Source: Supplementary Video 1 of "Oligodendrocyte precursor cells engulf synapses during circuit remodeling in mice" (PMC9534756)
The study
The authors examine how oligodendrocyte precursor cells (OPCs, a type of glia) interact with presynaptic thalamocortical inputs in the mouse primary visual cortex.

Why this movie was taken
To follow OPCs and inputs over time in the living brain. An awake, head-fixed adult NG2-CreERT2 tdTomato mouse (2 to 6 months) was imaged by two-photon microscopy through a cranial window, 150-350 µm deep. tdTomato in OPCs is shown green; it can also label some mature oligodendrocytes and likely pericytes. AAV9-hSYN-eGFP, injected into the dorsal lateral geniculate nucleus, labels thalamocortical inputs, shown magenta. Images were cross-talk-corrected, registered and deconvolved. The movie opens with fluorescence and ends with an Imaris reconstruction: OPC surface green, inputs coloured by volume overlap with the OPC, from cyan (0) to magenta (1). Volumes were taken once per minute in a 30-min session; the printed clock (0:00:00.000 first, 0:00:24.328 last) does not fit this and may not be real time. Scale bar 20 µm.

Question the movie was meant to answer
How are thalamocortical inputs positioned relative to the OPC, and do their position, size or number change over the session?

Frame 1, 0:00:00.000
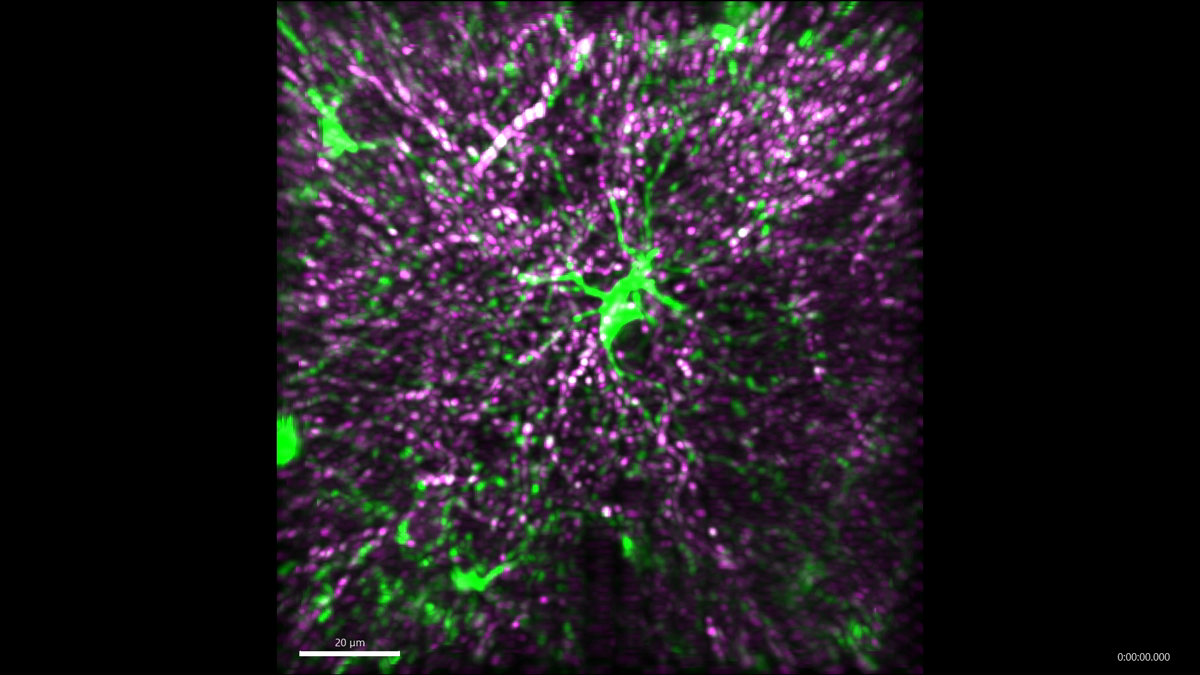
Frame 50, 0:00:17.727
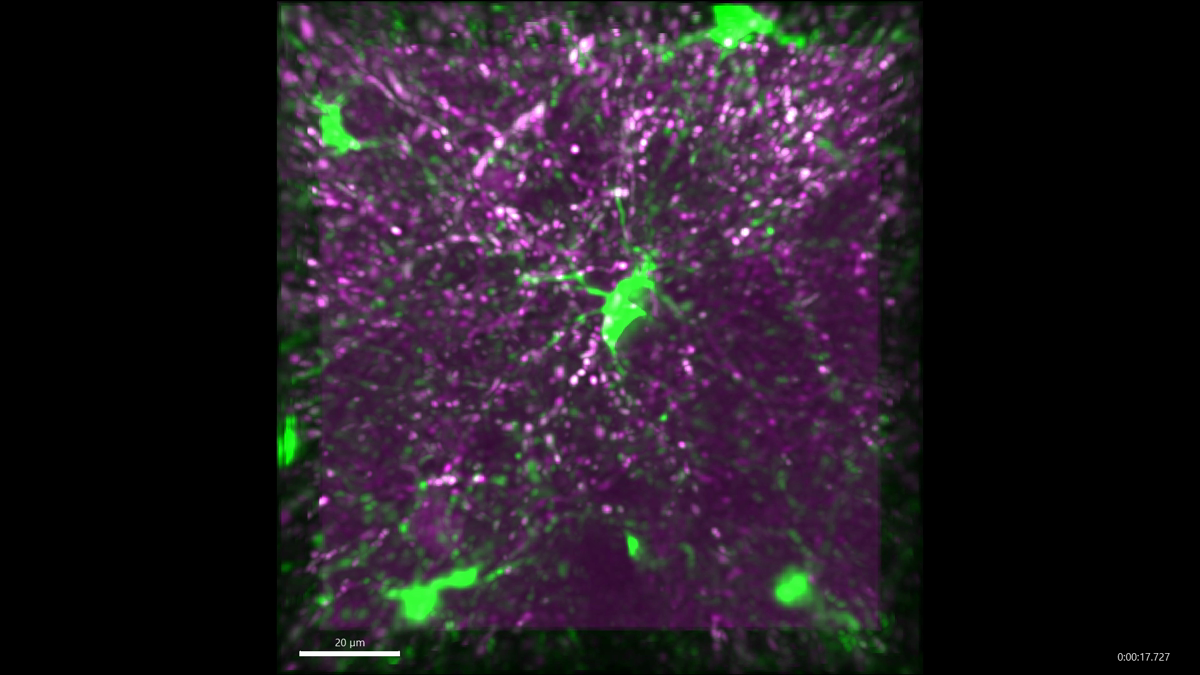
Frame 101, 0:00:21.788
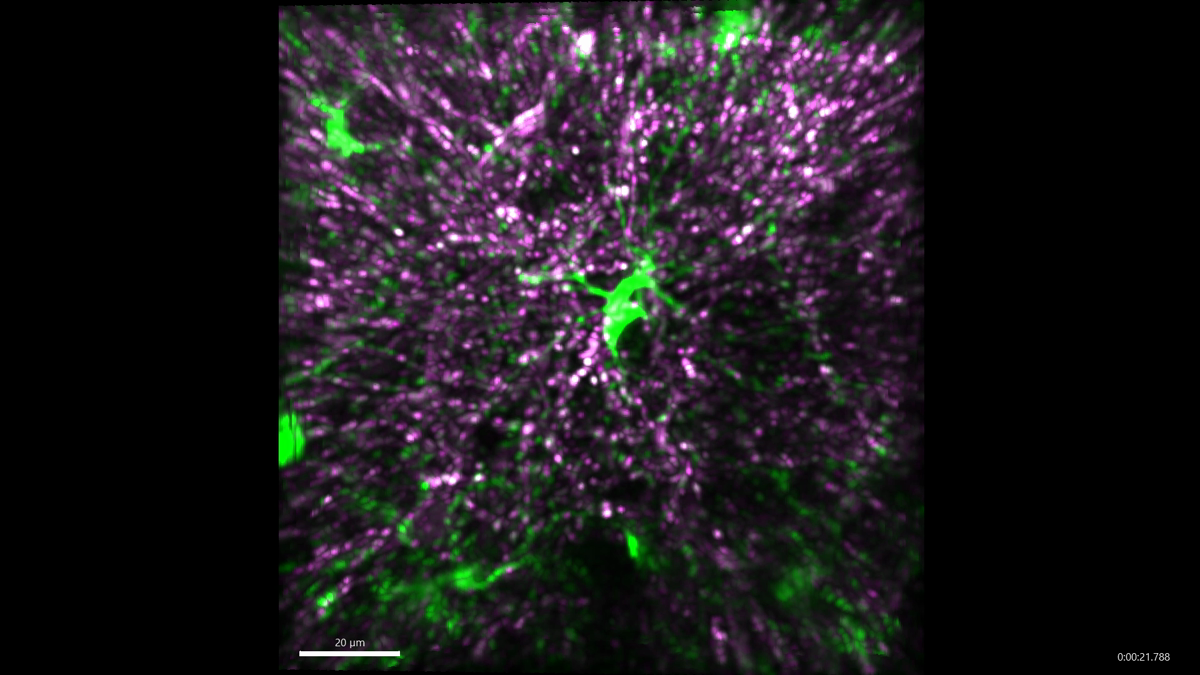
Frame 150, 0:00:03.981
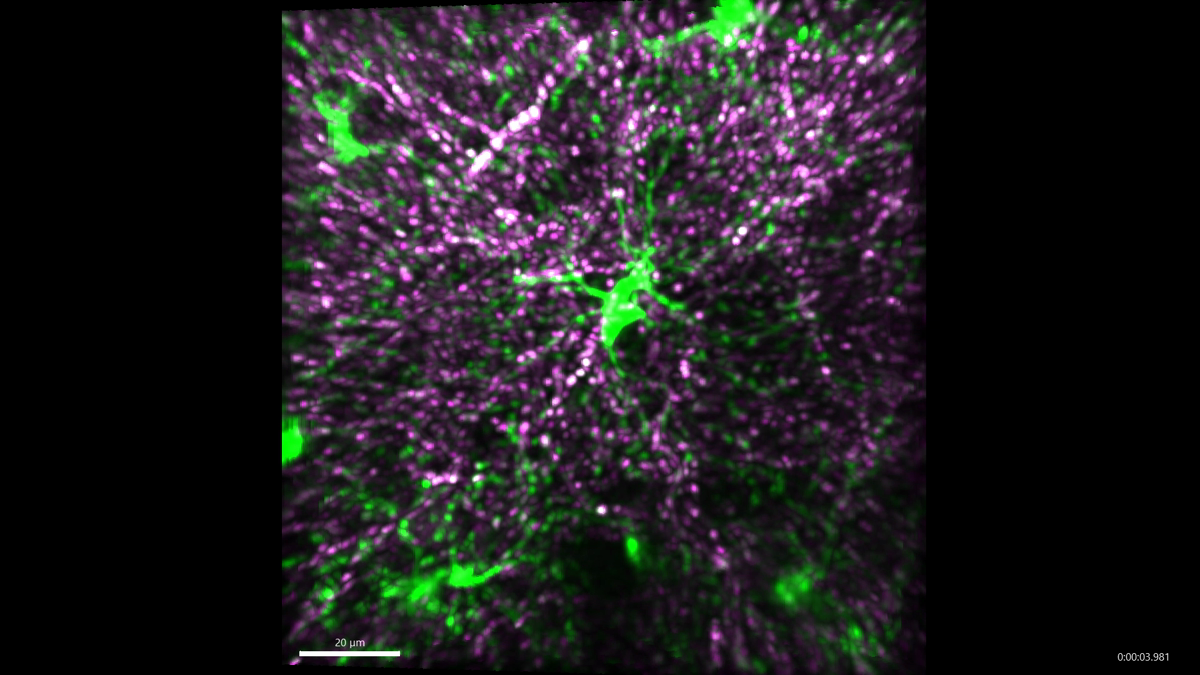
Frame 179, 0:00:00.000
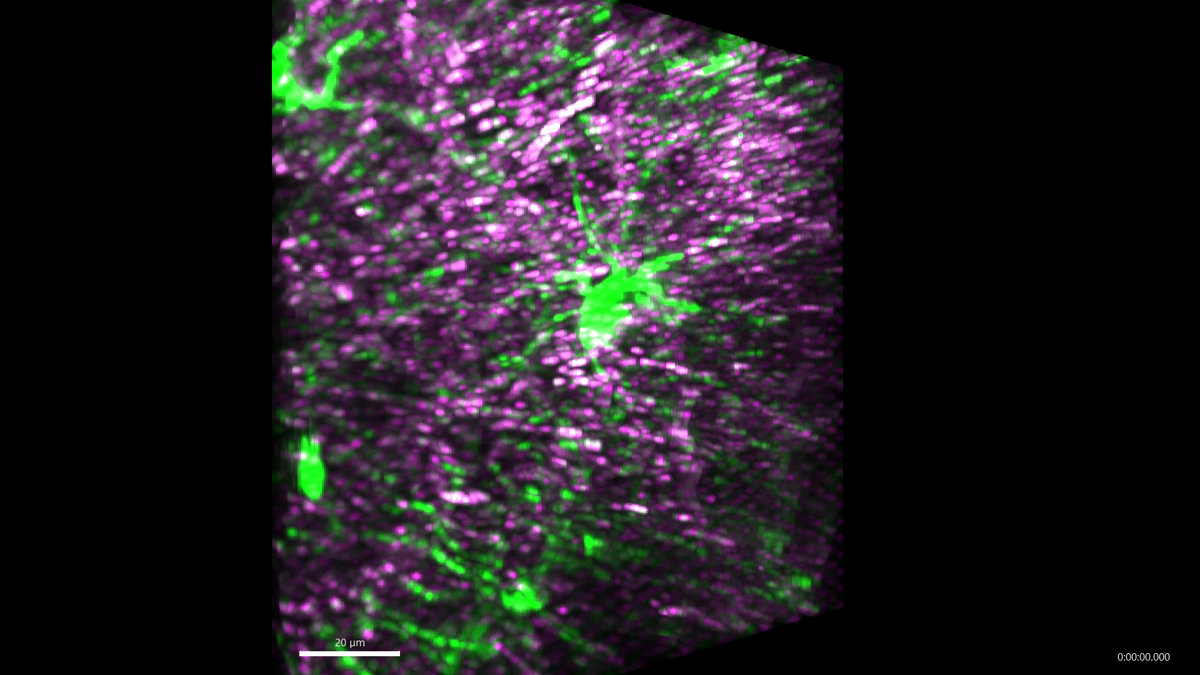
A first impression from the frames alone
An OPC process tip repeatedly ends at the same persistent bouton pair, while the overlap score there toggles. Seen: in the first volume a thin tdTomato process rises from the soma and ends at a bright bouton pair. The pair stays within about 1 µm in both fluorescence and reconstruction. Two inputs there score high at 0:00:04.207, and later scores run from near zero to intermediate. The traced process is missing at 0:00:20.017 and returns to the same place by 0:00:24.328. Fluorescence late in the session (frames 50, 100, 101) still shows a faint process below the pair. Inference: this may be a lasting or repeatedly renewed tip contact, possibly a sampling site, that the surface tracing drops when tdTomato dims. A stable contact without removal differs from uptake, and the notes did not link the two displays at this site.

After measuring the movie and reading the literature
Glial tip only appears to touch nerve endings
In the flat view a thin branch of a glial precursor cell seems to end at a bright cluster of nerve endings for half an hour, but when the one volume that the movie rotates is turned, the branch tip lies about 12 micrometres or more in depth from the nearest clearly resolved bright ending, and the 'toggling' comes mostly from the tracing.

Depth could be tested in only one of the 29 volumes, the first, at one site of one cell. Within that limit the proposed contact fails.

The first reader saw a thin branch of an oligodendrocyte precursor cell end at a bright bouton pair, lose its traced tip and regain it at the same place, and suggested a lasting or renewed sampling contact without uptake.

In the flat view the description is largely right. The movie shows the same 29 volumes as fluorescence, forward then reversed, and as reconstruction. The bright cluster holds its position to about 1 µm and a thin process ends beside it.

When the first volume rotates, the tip slides away from the nearest resolved bright bouton, from 5 to 59 pixels. That means at least 11.8 µm of depth between them; the right bouton is about 16 µm away. Two points on the same process differ by only about 2 µm. The second rotation parts them in the opposite direction. A third, left bouton could not be resolved. Chance alignment is not rare: 9% of random points near this cell fall within 1 µm of a comparably bright bouton in projection.

The disappearances have ordinary causes. The process is above a random-position null in 27 of 29 volumes. The trace fails in five, and in three of those the process is plainly there. In the other two, v19 and v20, the fluorescence is lost as well. The missing trace at 0:00:20 is v20, so it is not a tracing failure alone. These are the only two volumes in which boutons in the tip's depth band are selectively degraded. Motion in those slices is the likely cause, but it is inferred.

The overlap score mixes different objects. At 0:00:04 the traced surface loops around the bright cluster, which turns magenta; in v7 the same cluster is cyan; elsewhere mostly smaller objects are scored. In v19 and v23 the cell surface is missing and nearly all inputs are magenta. Green signal at bright boutons far from the cell suggests residual eGFP leakage that could feed such loops, which was not tested directly.

The source paper uses this movie at three times and plots averages; it does not report this site. Electron microscopy has shown OPC tips ingesting boutons (PMC9889886), but this site adds nothing to that.

Still open: a faint eGFP spot travels with the tip about 2 µm away in the rotation. Whether it touches the tip, or stays there, cannot be told from this movie.

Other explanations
1. Stable tip contact with a bright bouton of the cluster. For: constant x,y position in projection. Against: at least 11.8 µm (main) and about 16 µm (right) apart in z in v0. The left bouton could not be resolved; by eye its edge also parts from the tip. About 5%.

2. Repeated retraction and return. For: trace missing in 5 of 29 volumes; fluorescence at background in v19 and v20. Against: process present in 27 of 29; the two losses are adjacent, and are the only two volumes where boutons in the tip's depth band are selectively degraded. A true brief retraction about 3%.

3. A different, dimmer bouton at the tip's own depth. For: a faint eGFP spot (M about 100-140) travels with the tip through rotation, 9-11 px (about 2 µm) away (frames 163-182); a small traced object stays near the tip in v0 and is often magenta or purple later. Against: 2 µm is not shown to be contact; cross-talk is large. Persistence at this depth is untested. About 20%, and it would be an ordinary input of the kind the paper counts.

4. Local biological dimming. Against: the neighbouring process dims too, 126 to 40. Bleaching and focus drift cannot be separated.

5. Wrong z scale or rotation effect. Against: same-process control; halving z would still leave about 6 µm to the main bouton.

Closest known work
Nearest opened: PMC9889886 (passages). Serial EM of mouse visual cortex: OPC tips carry filopodia, processes contact axons, and boutons or axon pieces are ingested at tips; it cites in vivo work on transient interactions. Same: OPC tips and boutons. Differs: fixed tissue, nanometre contact, no time course.

PMC9534756 (source, opened): same cell and movie; contact and engulfment as averages, no tip-bouton pair.

PMC11782495 (passages opened): OPC processes contact neuronal somata depending on activity; different target.

PMC6800000 (abstract only): afferent synapses onto OPCs, including from thalamic nuclei; real contacts are expected, but not imaged live.

Left as new: nothing biological. Only a caution about this movie remains.

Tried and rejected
Retraction as the main cause: ridge test positive in 27 of 29 volumes, and able to report absence (v19, v20). Cluster drift: mostly shared field shift.

Measurements that went against or failed: my first depth figure (at least 14 µm) followed the right bouton at late frames; the nearest resolved bouton gives 11.8 µm. Whole-pixel template tracking to frame 172 gave a smaller gap, about 9 µm (tip -8, cluster +1); it loses sub-pixel shifts, so it is used only to order structures by depth. Two trackers of the second rotation failed: in a check the process tracker jumped to the traced surface (7 µm), and in a check the cluster tracker stuck at x 622 and showed almost no separation. The kymograph shows both objects parting and replaces them. v8 and v28 go the other way in the depth-band test (0.89 against 0.81; 0.89 against 0.84), as expected for slice-specific disturbance.

Coloured-pixel counts at the cluster overlap neighbouring objects and static marks; used only for presence of the surface. Not possible: raw slices, depth in later volumes, or bleach-corrected raw profiles.

